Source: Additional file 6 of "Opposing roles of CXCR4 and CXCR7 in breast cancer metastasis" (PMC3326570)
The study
The authors make rat mammary adenocarcinoma cells (MTLn3) that overexpress the chemokine receptors CXCR4, CXCR7 or both, grow them as tumours in the mammary fat pad of SCID mice, and test what these two CXCL12 receptors do at different steps of tumour progression.

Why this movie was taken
It is the empty-vector control (MTLn3 JP, JP1520 vector, no added receptor) in a set of four intravital movies, one per cell line. A primary tumour, in a group averaging 1,300 mm3, was exposed by skin-flap surgery in an anaesthetised mouse and imaged by multiphoton microscopy (880 nm, 25x water objective). Green: GFP in the carcinoma cells. Purple: extracellular matrix (collagen) fibres, seen by second harmonic generation. Unlabelled host cells appear as dark shadows. Single panel; one frame every 2 min, about 30 min in all. Z-series were taken in 5 µm steps; whether the movie shows one plane or a projection is not stated. Scale bar 10 µm.

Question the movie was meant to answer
Do control carcinoma cells protrude or move within the living primary tumour over this period, and if so, how many and where?

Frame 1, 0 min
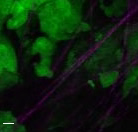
This is a living mammary tumour in which MTLn3 carcinoma cells, filled with GFP, share stroma with collagen and unlabelled host cells. MTLn3 cells are known from other intravital work to crawl by actin-driven protrusion, often along collagen fibres (PMC1159039) and alongside macrophages that supply EGF. CXCL12 from stromal cells can add to this through CXCR4, a Gi-coupled receptor that can drive protrusion and chemotaxis, while CXCR7 mainly signals through arrestin and scavenges the ligand (PMC2820091). These control cells carry only the empty vector, so the movie probes how much they protrude or move without added receptor.

At the start, the carcinoma cells sit mostly in closely packed groups on one side of a thick, straight collagen bundle, with a few more separate cells beyond it and weaker fibres between them. Dimmer cells probably lie partly out of focus or express less GFP. Between the groups, an elongated, bent cell about 35 µm long curves around a dark notch, which could be a host cell or just unlabelled space. Its waist is narrow and dimmer than its two ends, so it could instead be two cells in contact; I call it the bent cell for short. A blunt lobe extends from a neighbouring group into a dark gap, and a smaller one projects from the large cell mass toward the collagen. These shapes could be active protrusions or cells moulded by their surroundings; a single frame cannot tell which.

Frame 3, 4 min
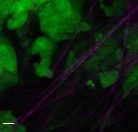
The carcinoma cells hold their positions and outlines over these 4 min. The bent cell still curves around the same notch, and neither the lobe in the dark gap nor the one facing the collagen advances measurably. In other intravital work the edges of motile MTLn3 cells advance at up to 8 µm/min (PMC1159039), so a fast-moving cell should already have shifted visibly. This favours stable shapes, perhaps set by neighbours and matrix, although slow or intermittent protrusion remains possible: a slow-moving class of mammary carcinoma cells covers only 2-15 µm per hour (PMC4227649), about 1 µm or less in this time.

The clearest change is in a small GFP-bright body, several microns long, near the separate cell beyond the thick collagen bundle: it is a short rod at 0 and 2 min and a hook by 4 min, when GFP in its new limb roughly doubles. It could be the tip of a thin process bending through the optical section, or a tumour-cell fragment, possibly carried by an unlabelled phagocyte. The separate cell beside it keeps its outline, and the collagen changes no more from 2 to 4 min than from 0 to 2 min, so a shift in focus of the whole field does not easily explain the hook. A local change in shape or depth is likelier.

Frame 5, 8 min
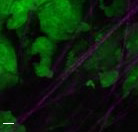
The carcinoma cells remain in place for another 4 min, with no cell body moving and no protrusion steadily lengthening. The bent cell keeps its curve around the dark notch, and the lobe in the neighbouring gap keeps its blunt end. The lobe facing the collagen ends within about 0.5 µm of where it was, which is too little to call retraction. Eight minutes of stable outlines makes moulding by neighbours and matrix more likely than active crawling, though actin could still turn over inside a cell without moving its edge.

The small GFP-bright body by the separate cell stays hooked and in place from 4 to 8 min, but its change is not over: GFP in the new limb rises by about a third, and the inner angle of the hook begins to fill. A gradual change in shape, or gradual entry of more of the body into view, fits this better than one brief bend. Its lack of travel weakens the idea of a migrating phagocyte carrying it; a tethered process or lodged fragment now seems more likely, but neither is proven.

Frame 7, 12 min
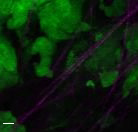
Most carcinoma cells still hold position, and the only hint of edge movement is in the lobe facing the collagen. Its rounded end looks more tapered by 12 min, narrowing by about 1 µm or less, but its tip stays within about half a micron of its earlier reach. Local actin remodelling could reshape a membrane edge this way without extending it, but so small a change is at the limit of what can be resolved here. No cell body follows the tip, so this is not migration.

The bent cell and the blunt lobe in the neighbouring gap stay unchanged, which still favours shapes held by neighbours and matrix. The hooked GFP-bright body becomes more compact as its inner angle keeps filling and its thin tail looks shorter, without travelling. A tethered process or lodged fragment remains plausible. Meanwhile dim GFP profiles on both sides of the thick bundle brighten by roughly a tenth while the packed groups do not, so the tissue may be shifting slightly in depth and bringing those dimmer cells closer to focus.

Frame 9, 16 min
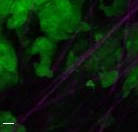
The carcinoma cells again stay put, and the best candidate protrusion shows no extension. The lobe facing the collagen reaches no further toward the bundle and looks rounder by 16 min, whereas a sustained actin-driven protrusion should have lengthened or drawn cytoplasm forward. The earlier taper was therefore probably a brief edge fluctuation of a micron or less, or a different optical slice through the same lobe; nothing in these minutes separates the two.

The bent cell still curves around its dark notch, which neither fills nor moves. If a host cell occupies it, that cell is not migrating either. The small GFP-bright body changes from an arch to a more filled, compact form without travelling. This continues the earlier filling, and fits either a lodged fragment or tethered process changing shape, or more of it coming into view. After 16 min, these control cells show no migration and no confirmed protrusion.

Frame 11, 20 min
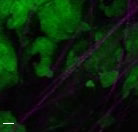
The carcinoma cells remain anchored for another 4 min: no cell body moves through the stroma, and the bent cell still wraps its dark notch. The lobe facing the collagen looks more tapered again by 20 min without clearly reaching further. Its tip therefore fluctuates, or is sampled at varying depth, rather than building a sustained protrusion. The separate cell beyond the bundle keeps a short corner spike of about the same length, so that too is not measurably growing.

The small GFP-bright body fills in to a smooth dome by 18-20 min without travelling. A second small GFP-positive profile, beside the thick bundle, looks smoother by 20 min but is no brighter overall. Dim cells flanking the bundle, and a faint one by the thinner fibres farther beyond it, brighten by roughly 15% while the bundle itself fades by about 10%. A cell making more GFP would not do this in step with its neighbours and opposite to collagen, so a slow shift in depth probably reveals them. That shift may contribute to the dome, although real rounding up remains possible.

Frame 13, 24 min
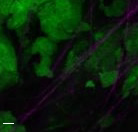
The carcinoma cells still hold their places, so 24 min have passed with no migration in this control field. The bent cell keeps its curve around the dark notch, and the neighbouring blunt lobe does not advance. The tip of the lobe facing the collagen also stays within about half a micron of its position at 20 min. This argues against a sustained actin-driven protrusion, although small ruffling of the edge remains possible.

The small GFP-bright body stays anchored and keeps its dome about 8-9 µm across with the same brightness, so its earlier filling has levelled off rather than reversed, despite a slight dip in the outline of its base. The second small profile beside the bundle looks a little patchier, with no change in its total signal. Across the field the trend runs one way: the packed groups and the thick bundle dim further while the dim cells flanking the bundle brighten slightly. A slow drift in depth fits this better than breathing, which should carry objects back and forth. The dome's stable shape leaves both explanations open: drift that has exposed most of a stationary body, or a body that rounded up and stopped.

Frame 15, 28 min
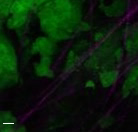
The control carcinoma cells finish 28 min without any cell body migrating, and none builds a protrusion that lasts. The lobe facing the collagen ends within a micron of where it began. The separate cell's short corner spike looks weaker, as it has at times before, and never developed into a growing protrusion.

The bent cell keeps its curve around the dark notch. GFP dims by about 5-10% across most of the field from 24 to 28 min, and the bent cell's narrow waist fades no more than the packed groups, so its cytoplasm is not visibly thinning. The small GFP-bright body keeps its dome. Depth drift, bleaching or less laser light reaching the cells could each contribute to the general dimming.

Neighbours and matrix may hold these cells, perhaps with too little local chemotactic drive to start crawling; nothing here measures either. Slow crawling is harder to exclude: at the 2-15 µm per hour seen for slow-moving mammary carcinoma cells elsewhere (PMC4227649), a cell would cover only about 1-7 µm in 28 min, and the lower end would be missed. In other work only a subset of metastatic tumour cells is motile (PMC1159039), so one quiet field cannot show that lack of added receptor is the cause.

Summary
In this tumour, GFP-filled MTLn3 carcinoma cells lie packed beside a thick collagen bundle, with sparser cells beyond it. In other work such cells crawl by actin-driven protrusion, guided by EGF from macrophages and, through CXCR4, by CXCL12. These control cells carry no added receptor, and from 0 to 28 min no cell body migrates. The bent cell, which could be two cells in contact, curves around the same dark notch throughout, and the blunt lobe of the neighbouring group never advances.

The lobe facing the collagen changes its tip shape slightly, most visibly at 12 and 20 min, but its reach varies by no more than about 1 µm with no sustained extension. A small GFP-bright body changes from a rod (0-2 min) to a hook (4-8) and fills gradually to a dome by 18-20 min, then keeps that form without travelling. Over the movie the bright cells lose about a fifth of their signal and the collagen bundle about a third, while dim cells flanking the bundle brighten by about a quarter or more up to 24 min. This one-way pattern fits slow drift in depth, perhaps with some bleaching. Neighbours and matrix may hold the cells in place, with too little local cue to start crawling, but the movie measures neither adhesion nor chemokine.

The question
In this field, no carcinoma cell visibly migrates and none makes a sustained protrusion in 28 min. Comparing 0, 8, 16, 20 and 28 min shows this best: the packed groups, the bent cell and the separate cell beyond the bundle keep their positions, with most traced edges ending within about 0.5 µm of where they began. The only protrusion candidate is the lobe facing the collagen, at the edge of the large cell mass, and its small fluctuations show no sustained growth.

The answer is clear for fast migration but partial for protrusion and slow movement. Ruffles of a micron or so, movement in depth, or crawling at the lower end of the 2-15 µm per hour reported for slow mammary carcinoma cells (PMC4227649) could be missed. One field and half an hour cannot give a rate for the control line, or show whether added receptors change it.

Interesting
1. The small GFP-bright body becomes a dome about 8-9 µm wide. Its second limb appears between 2 and 4 min while the cell beside it keeps its outline, and its filling does not reverse. It could be an apoptotic fragment or tumour material inside a phagocyte rounding up, or the edge of a stationary cell exposed by depth drift. I cannot choose firmly; the sudden local start makes some real shape change plausible (low confidence). Full z-stacks, with a macrophage label and annexin V, would separate these.

2. The dark notch in the bent cell keeps its shape for 28 min. The carcinoma cell may be moulded around a resident host cell, such as a macrophage or fibroblast, or around unlabelled space (low confidence). Macrophage and fibroblast reporters, with a dextran-labelled vasculature, would identify it.

3. Dim GFP profiles flank the collagen bundle, and they brighten up to 24 min while the bright cells and the bundle fade. The tissue is probably drifting slowly in depth, revealing cells beside the fibres (moderate confidence); some may also be low expressers. Drift-corrected stacks and a membrane marker would test this. If they are aligned carcinoma cells, longer imaging would show whether they later use the bundle as a track.

